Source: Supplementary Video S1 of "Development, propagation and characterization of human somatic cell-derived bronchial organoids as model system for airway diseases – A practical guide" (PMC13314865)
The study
The authors give protocols for growing, passaging, storing and analysing human bronchial organoids. These are three-dimensional airway epithelial cultures grown from somatic (not iPSC) airway cells in Matrigel drops, in a serum-free medium with growth factors. In this system the outer face of an organoid is the basal side of the epithelium, and the lumen inside corresponds to the apical (air-facing) side.

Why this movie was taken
It is part of the basic description of the living cultures. A culture was maintained to allow a high level of differentiation (exact age not stated) and filmed live on an inverted Motic AE31E microscope. The image is transmitted light with no fluorescent marker; no drug or other treatment is mentioned. Single panel, 446 frames. The methods state 4× magnification, but the field looks more magnified than that, so the actual magnification is uncertain. Frame interval, duration and scale are not given, and no clock or scale bar is visible in the first and last frames.

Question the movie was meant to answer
What do the wall and interior of a living, long-cultured organoid look like, and what movement, if any, can be seen and where?

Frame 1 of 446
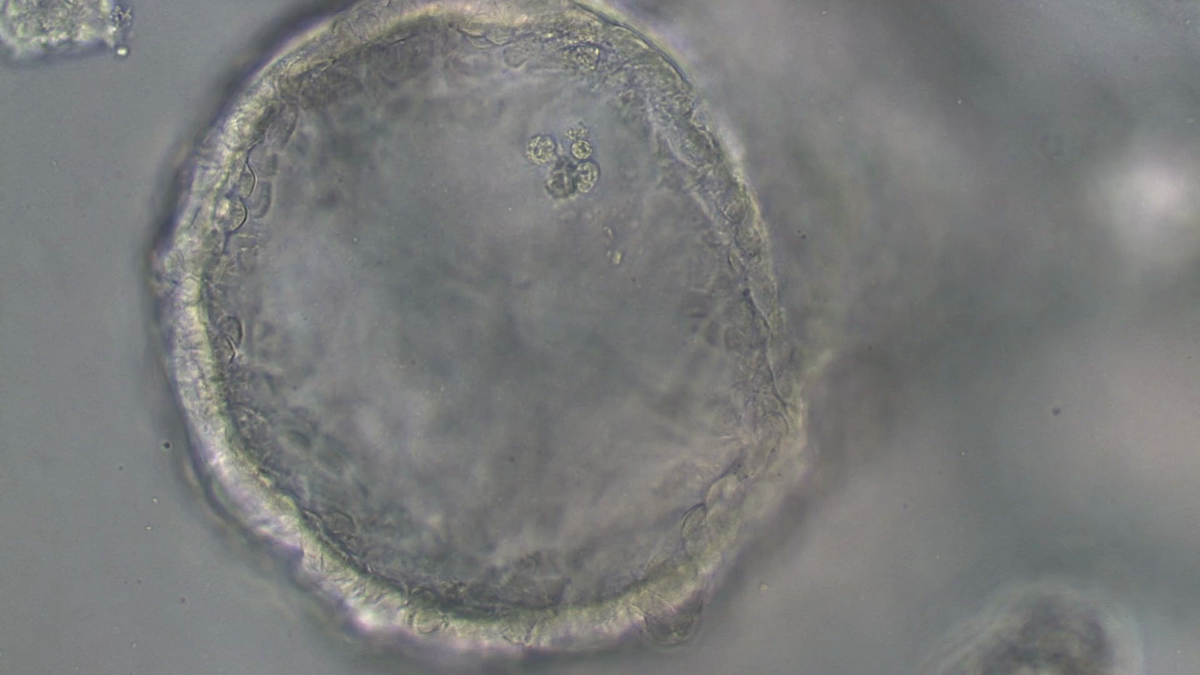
Airway basal cells have built a hollow epithelial sphere here, with their basal face anchored toward the Matrigel and their apical face enclosing a fluid-filled lumen. In bronchial epithelium generally, basal cells act as progenitors for secretory cells, which release mucins and other proteins, and for multiciliated cells, whose dynein-driven cilia beat many times per second to move mucus. Ion transport draws water into a sealed lumen and can inflate it, so the wide cavity suggests net secretion, past or present, held in by tight junctions.

The epithelium forms a continuous wall around a largely clear lumen, with faint transverse lines that probably mark cell borders. Along its inner face, several cells dome into the cavity; these could be secretory cells with swollen apices, or cells being extruded. The small cluster of rounded, granular bodies within the outline of the lumen is probably shed, dying cells, although one focal plane cannot prove that they float free of the wall.

Between two groups of domed cells, the apical surface bears a tuft of fine, short streaks that reach into the lumen and could be cilia. Without a marker, cell types cannot be assigned, and a still cannot show beating. The movie tests for function: shimmering at the apical border or circulating debris would point to beating cilia, whereas drift of the whole organoid would not.

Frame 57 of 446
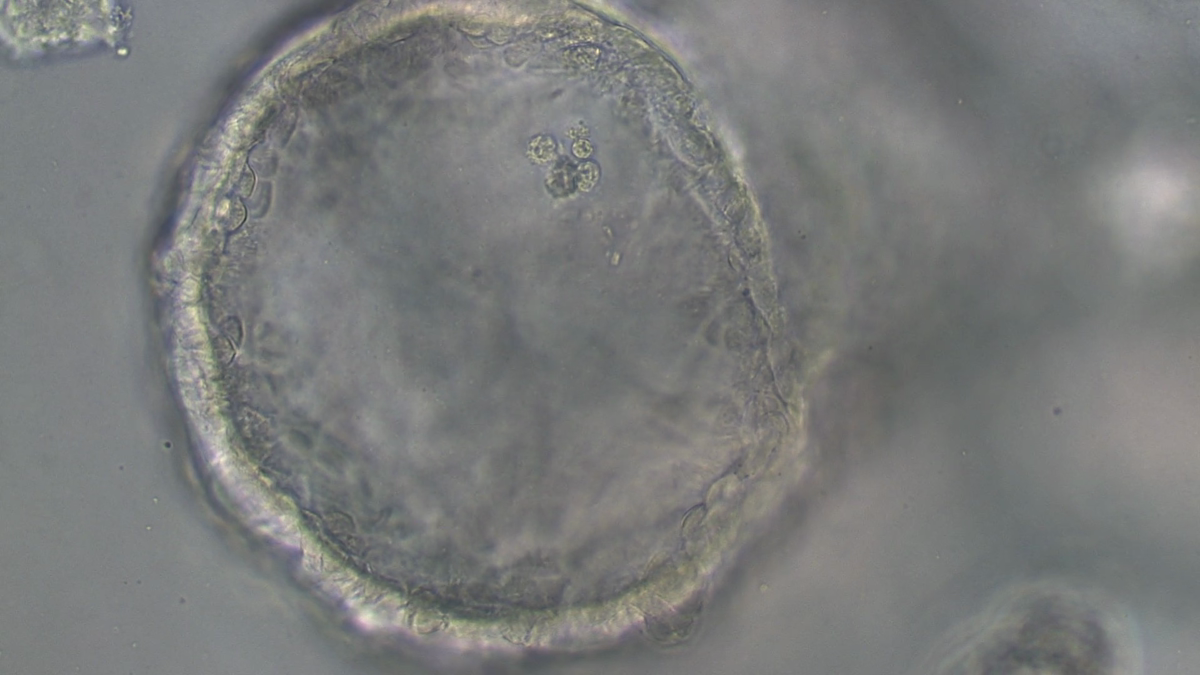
The apical epithelium is already driving the luminal fluid, probably with beating cilia. The tuft between the two groups of domed cells changes its streaks from each frame to the next while the domed cells hold their outlines, and similar cell-sized patches shimmer in many other parts of the wall. Cilia beating faster than the camera samples would look like this; debris passing by would not stay at fixed sites.

The fluid flows in an organized way. A dark particle drifts through the lumen toward the domed wall and softens as it leaves focus, and nearly all the fine specks that can be followed on that side of the lumen travel the same way, at roughly one granular-cell diameter per 20 frames. That shared course rules out Brownian jitter as the main cause. Specks nearer the granular cluster bend to run along the lumen instead, so the current fans out.

The granular cell cluster rocks as a unit, by up to about a tenth of a cell diameter between frames, but stays at its place. It is probably tethered, perhaps in mucus, and shaken by the fluid. The wall shows no extrusion or lumen swelling over this interval.

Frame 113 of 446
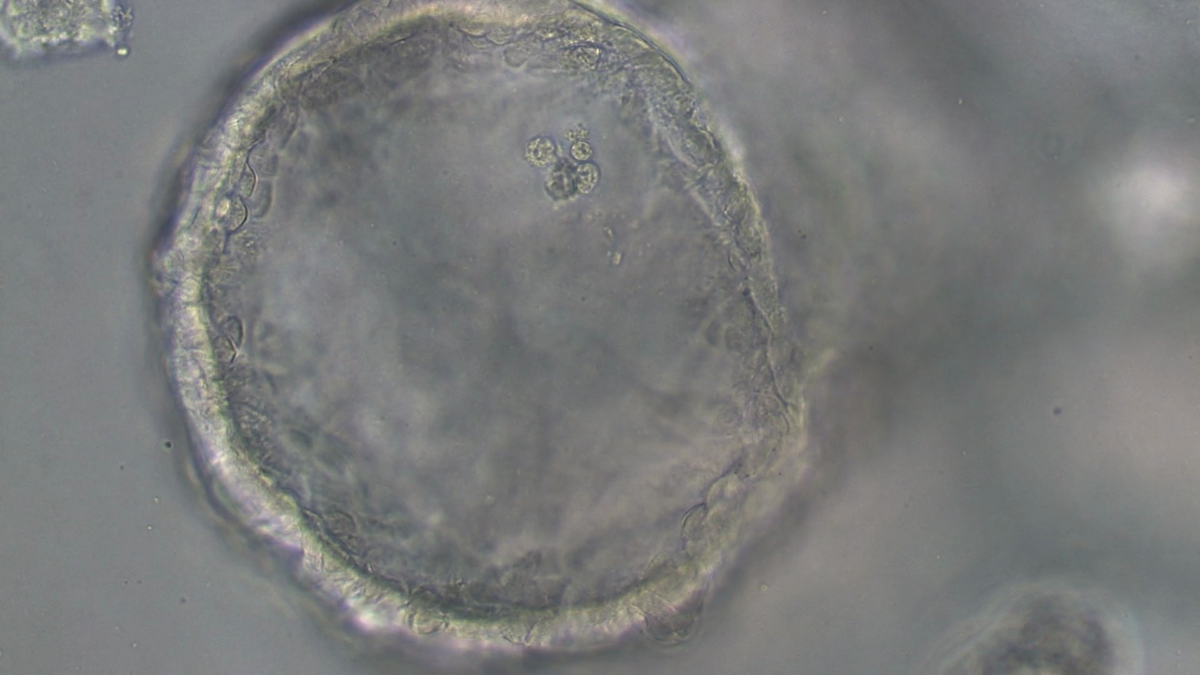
Multiciliated cells are probably at work in many parts of the wall, not at one site. The fringe between the two groups of domed cells and the granular patch below them renew their texture at every frame, and so do patches one to a few cells wide on the wall opposite the domed cells and on the wall farthest from the granular cluster. Several of these distant patches repeat with a steady rhythm of about two and a half to four frames, different from patch to patch, while the domed cells stay still. Separate rhythms at fixed sites fit cells beating independently and are hard to explain by a focus shift or by passively shaken mucus. Because cilia may beat more than once between samples, the rhythm seen need not be the true beat frequency.

The current persists: almost every speck I can follow on the dome side of the lumen still heads for the domed wall, and those between that wall and the granular cluster turn along the lumen. The granular cell cluster keeps rocking as a unit about a fixed position, which still fits tethering. Lumen size and wall outline do not visibly change.

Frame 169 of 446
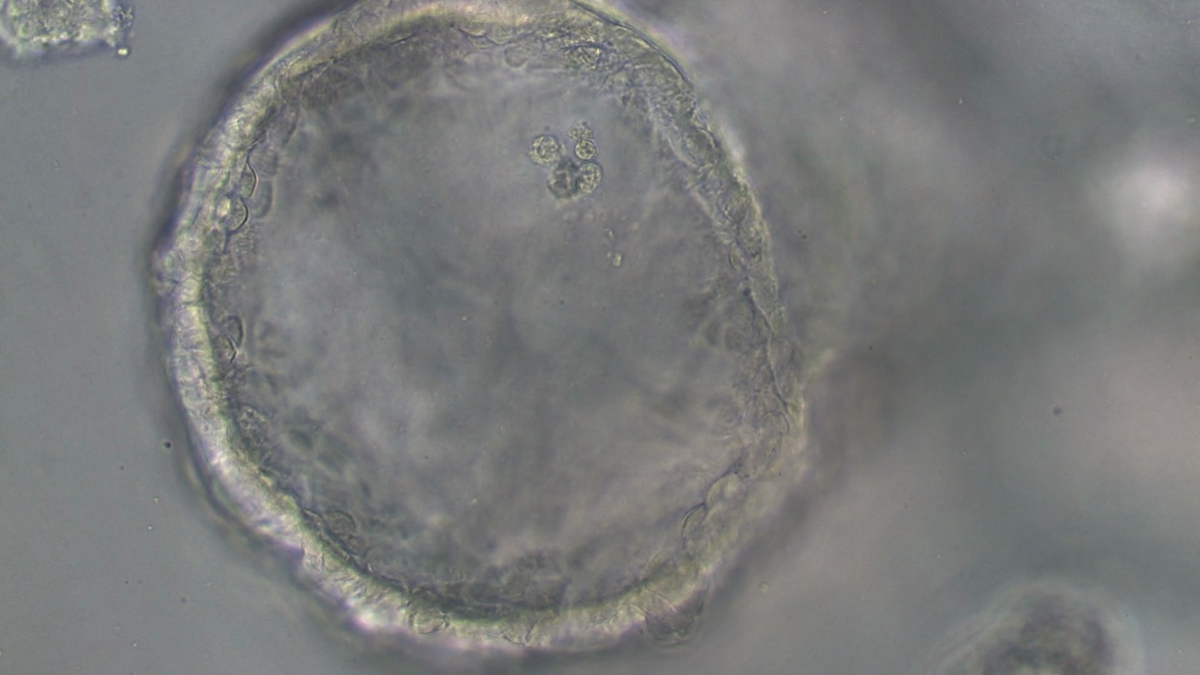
The ciliated wall probably keeps the lumen circulating, and part of the return path now shows. A dark particle crosses the lumen from near the wall beyond the upper domed cells toward the granular cell cluster, away from the domed wall, while nearly all specks in the middle of the lumen go the opposite way, toward the domed cells. Opposed streams in different parts of one cavity suggest recirculation, as expected when cilia push fluid along the wall of a closed space, and they argue against settling, which would carry particles one way.

The fringe between the two groups of domed cells renews its texture at every frame and shows short streaks at some moments, and the other shimmering patches stay active at their own sites. Persistence at fixed sites favours multiciliated cells over debris drifting past.

The granular cell cluster rocks back and forth with its cells moving together, and does not build up a steady drift even though a particle comes close to it. It is probably tethered, by mucus or to wall out of focus. The wall and lumen size do not visibly change, so I see no extrusion or swelling.

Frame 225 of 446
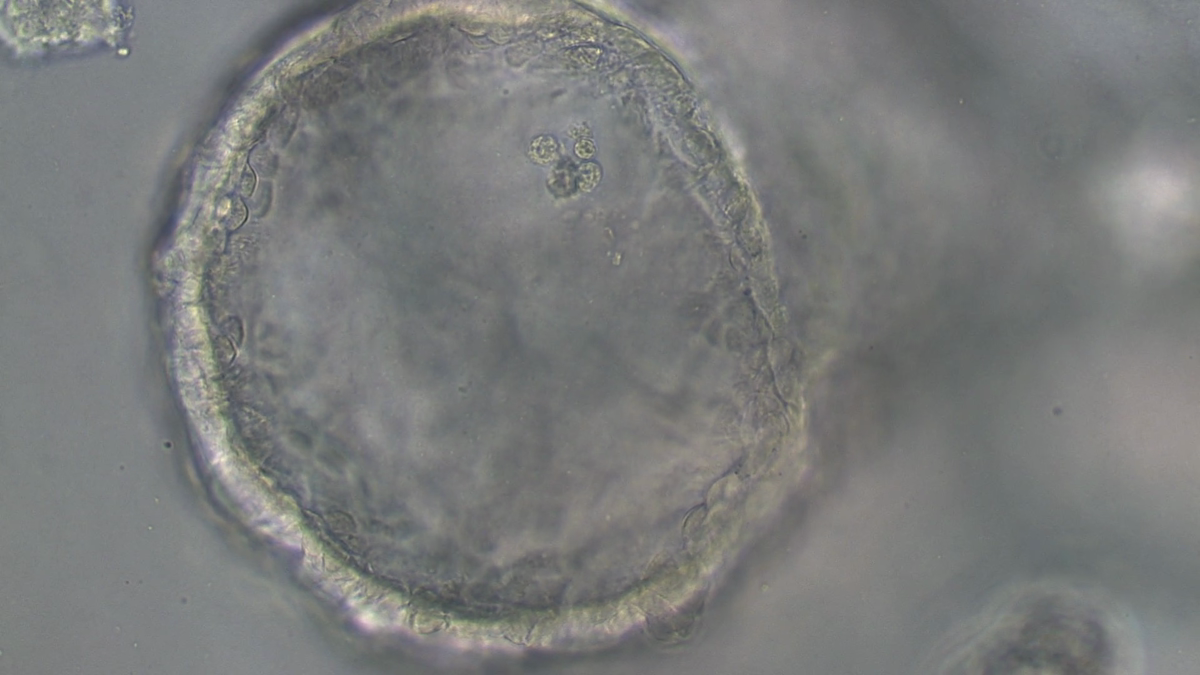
The luminal fluid is still carried past a stationary epithelium, mainly toward the wall that bears the domed cells. One small particle creeps that way and darkens, probably as it shifts through the focal plane, and all the other specks I can follow on this side of the lumen share its course. Their paths run in from a broad part of the lumen toward the stretch of wall that holds the domed cells and the fringe. This ties the current to the active wall, although other patches probably contribute.

The apical fringe between the domed cells and the granular patch below them keep renewing their texture at every frame, while the domed cells hold their outlines. On the wall farthest from the granular cluster, neighbouring patches keep separate steady rhythms of about 2.5 and 2.7 frames, which again fits ciliated cells beating independently. In healthy human airway organoids, coordinated ciliary beating makes the mucus turn in one direction, and this was lost in organoids with outer dynein arm mutations [PMC8647008].

The granular cell cluster and the debris beneath it shake in place while specks pass, which strengthens the case for tethering. The wall and lumen size do not visibly change.

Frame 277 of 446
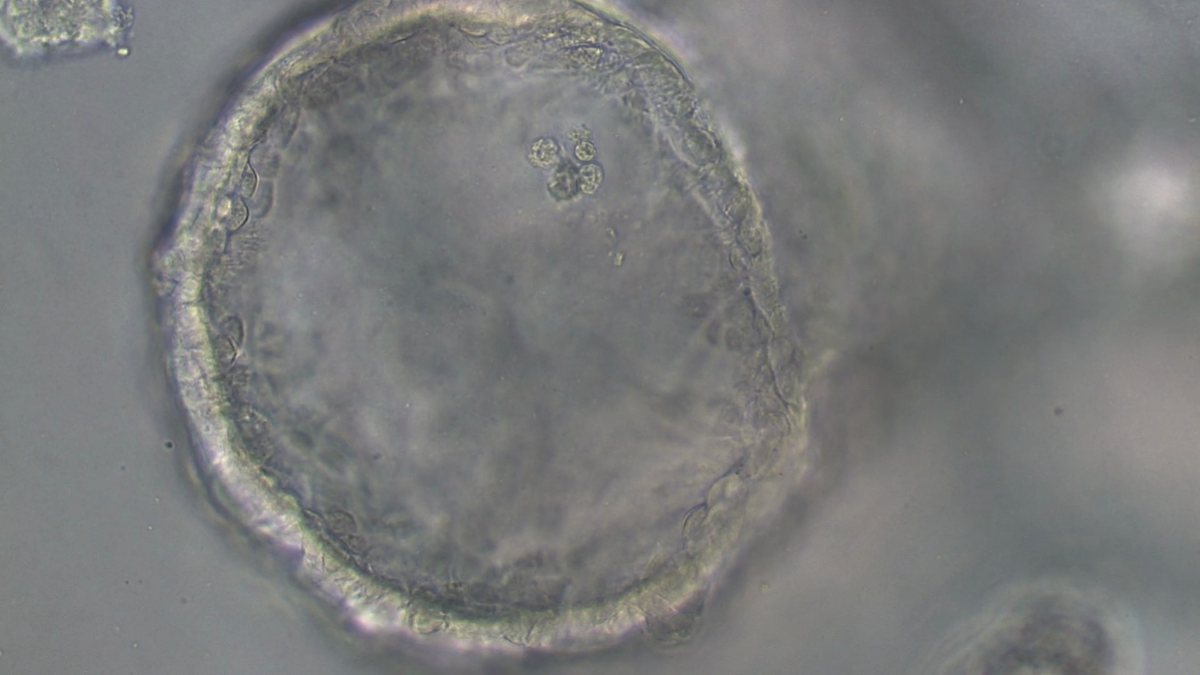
The apical tuft again has the look of a ciliated surface. Between the two groups of domed cells, short, fine streaks stand side by side at some moments and blur into grain at others, as they have since the start, while the neighbouring cells keep their outlines. The streaks stand a little less tall than a domed cell. Mucus strands could look similar, but the pattern is replaced from one frame to the next, faster than creeping mucus would allow.

The current is easy to follow in this interval. Two larger particles trace long paths through the lumen toward the domed wall, one nearly straight across and one curving in from the middle of the lumen, and every fine speck I can follow on this side goes the same way. Another dark particle moves the opposite way, out along the far side of the upper lumen, and turns toward the granular cell cluster, as in a return stream. Cilia pushing fluid around a closed cavity would explain both directions.

The granular cell cluster rocks as a unit and keeps its arrangement, as expected if it is tethered. The epithelium shows no visible extrusion or swelling.

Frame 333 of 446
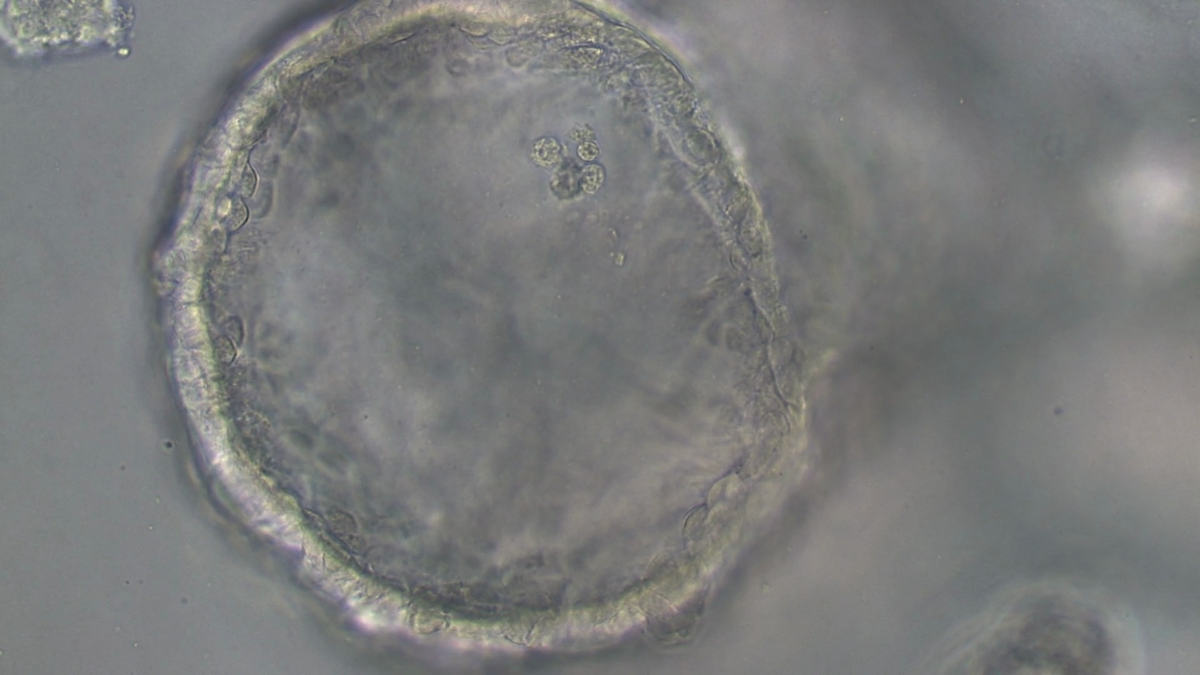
The apical epithelium keeps beating, probably, without pause or spread. The fringe between the two groups of domed cells shows fine parallel streaks at some moments and grain at others, with the same amount of change from frame to frame as before, while the cells on either side keep their outlines. The separate patches elsewhere on the wall also hold their sites and steady rhythms. Such constancy fits motile cilia powered by dynein better than loose debris, which should wander or disperse. Without a frame interval, these rhythms cannot be turned into a beat frequency.

The fluid keeps answering in the same way: every speck I can follow on the dome side of the lumen moves toward the domed wall, at about one granular-cell diameter per 20 frames.

The granular cell cluster swings slightly away from the domed wall late in the interval, by less than a tenth of a cell diameter, with its cells moving together and keeping their arrangement. This is a slow sway on top of its constant rocking and supports an elastic tether, probably mucus, rather than incorporation into the epithelium. The epithelium shows no visible extrusion, and lumen size is unchanged.

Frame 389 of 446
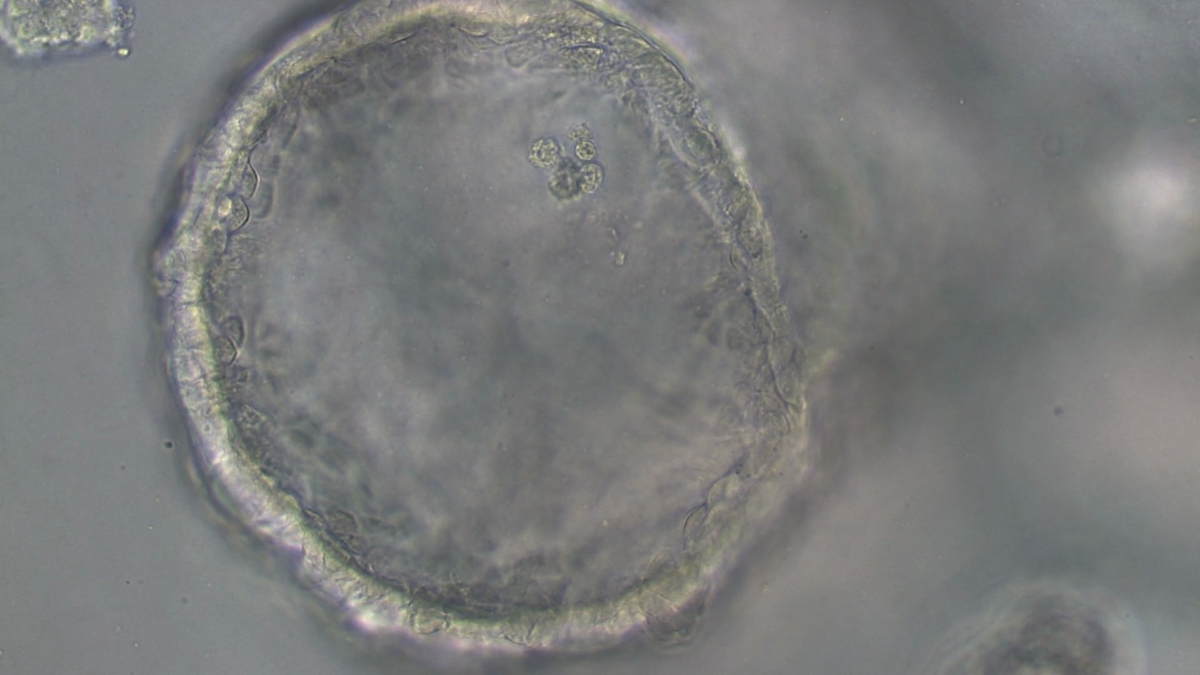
The multiciliated cells, as I read these patches, keep working while the rest of the wall stays still. The fringe between the two groups of domed cells alternates between fine parallel streaks and blurred grain, and neither spreads along the wall nor detaches; patches elsewhere shimmer at the same sites as before. This adds persistence rather than new evidence.

The current also persists. The fine specks I can follow in the middle of the lumen all travel toward the domed wall, and those between that wall and the granular cluster run along the lumen, so the flow has kept its pattern.

The granular cell cluster swings back slightly toward the wall bearing the domed cells, and the small debris beneath it shifts the same way by less. The movement is no larger than the cluster's rocking from one frame to the next, so it is sway about a fixed place rather than transport. Such a return is what an elastic tether, such as mucus, would give.

The domed cells keep their outlines and the lumen its size, so neither extrusion nor swelling is visible at this timescale.

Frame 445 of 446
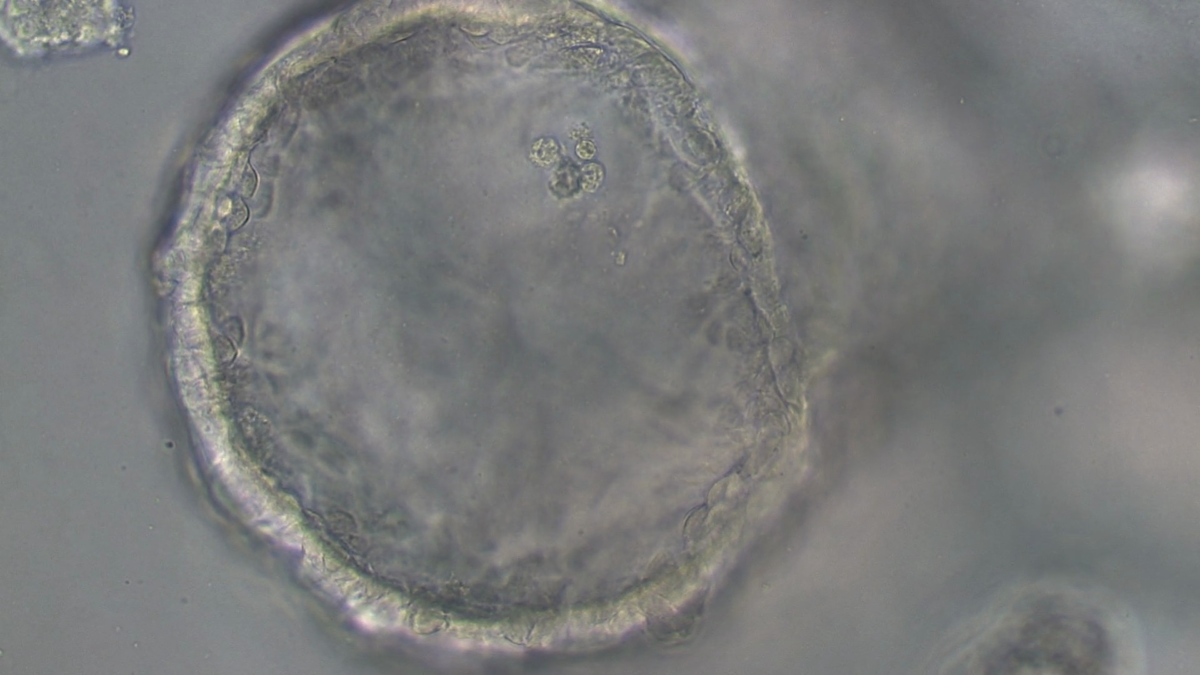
The epithelium ends the movie as it began: a stable wall with active, probably ciliated patches spread over its apical surface and a lumen stirred by them. The fringe between the two groups of domed cells still shows side-by-side streaks at some moments and grain at others, while patches on other parts of the wall keep their own steady rhythms. Multiciliated cells are the best explanation; confirming them would need timed, faster imaging or a ciliary marker such as acetylated tubulin.

The current has not weakened noticeably: all the specks I can follow in the middle of the lumen head for the domed wall, and one speck passes between the domed cells and sweeps quickly along the wall past the fringe. That motion beside the active surface is what cilia pushing fluid along the wall would produce.

The granular cell cluster keeps rocking about its place with its cells together, as expected of tethered cells. No extrusion or lumen swelling is visible; slower secretion or cell turnover could continue undetected.

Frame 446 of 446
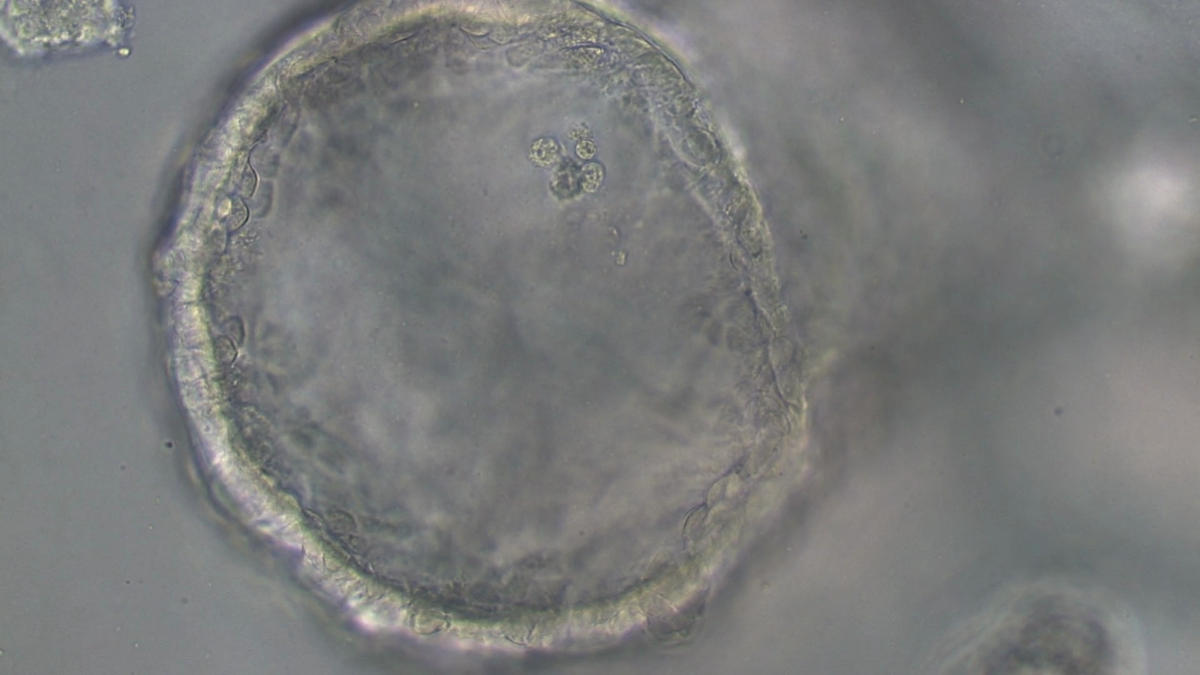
The active patches all around the apical surface change within a single frame step, while the domed cells and the outer wall stay in place. Just below the upper domed cells, a faint part of the fringe becomes a coarser, more contrasted tuft, and the granular patch beyond the lower domed cells loses much of its sharp grain. Patches on the wall opposite the domed cells and on the wall farthest from the granular cluster change too. The domed cells keep their outlines, so focus drift or whole-organoid movement is an unlikely cause.

This is continued agitation rather than a new event. Its speed fits cilia beating too fast for the camera to follow each stroke, and fits slow creeping of mucus less well, but mucus shaken by nearby cilia remains possible. The granular cell cluster barely moves in this step. Two frames cannot give a beat frequency, a flow direction or any evidence of secretion or extrusion.

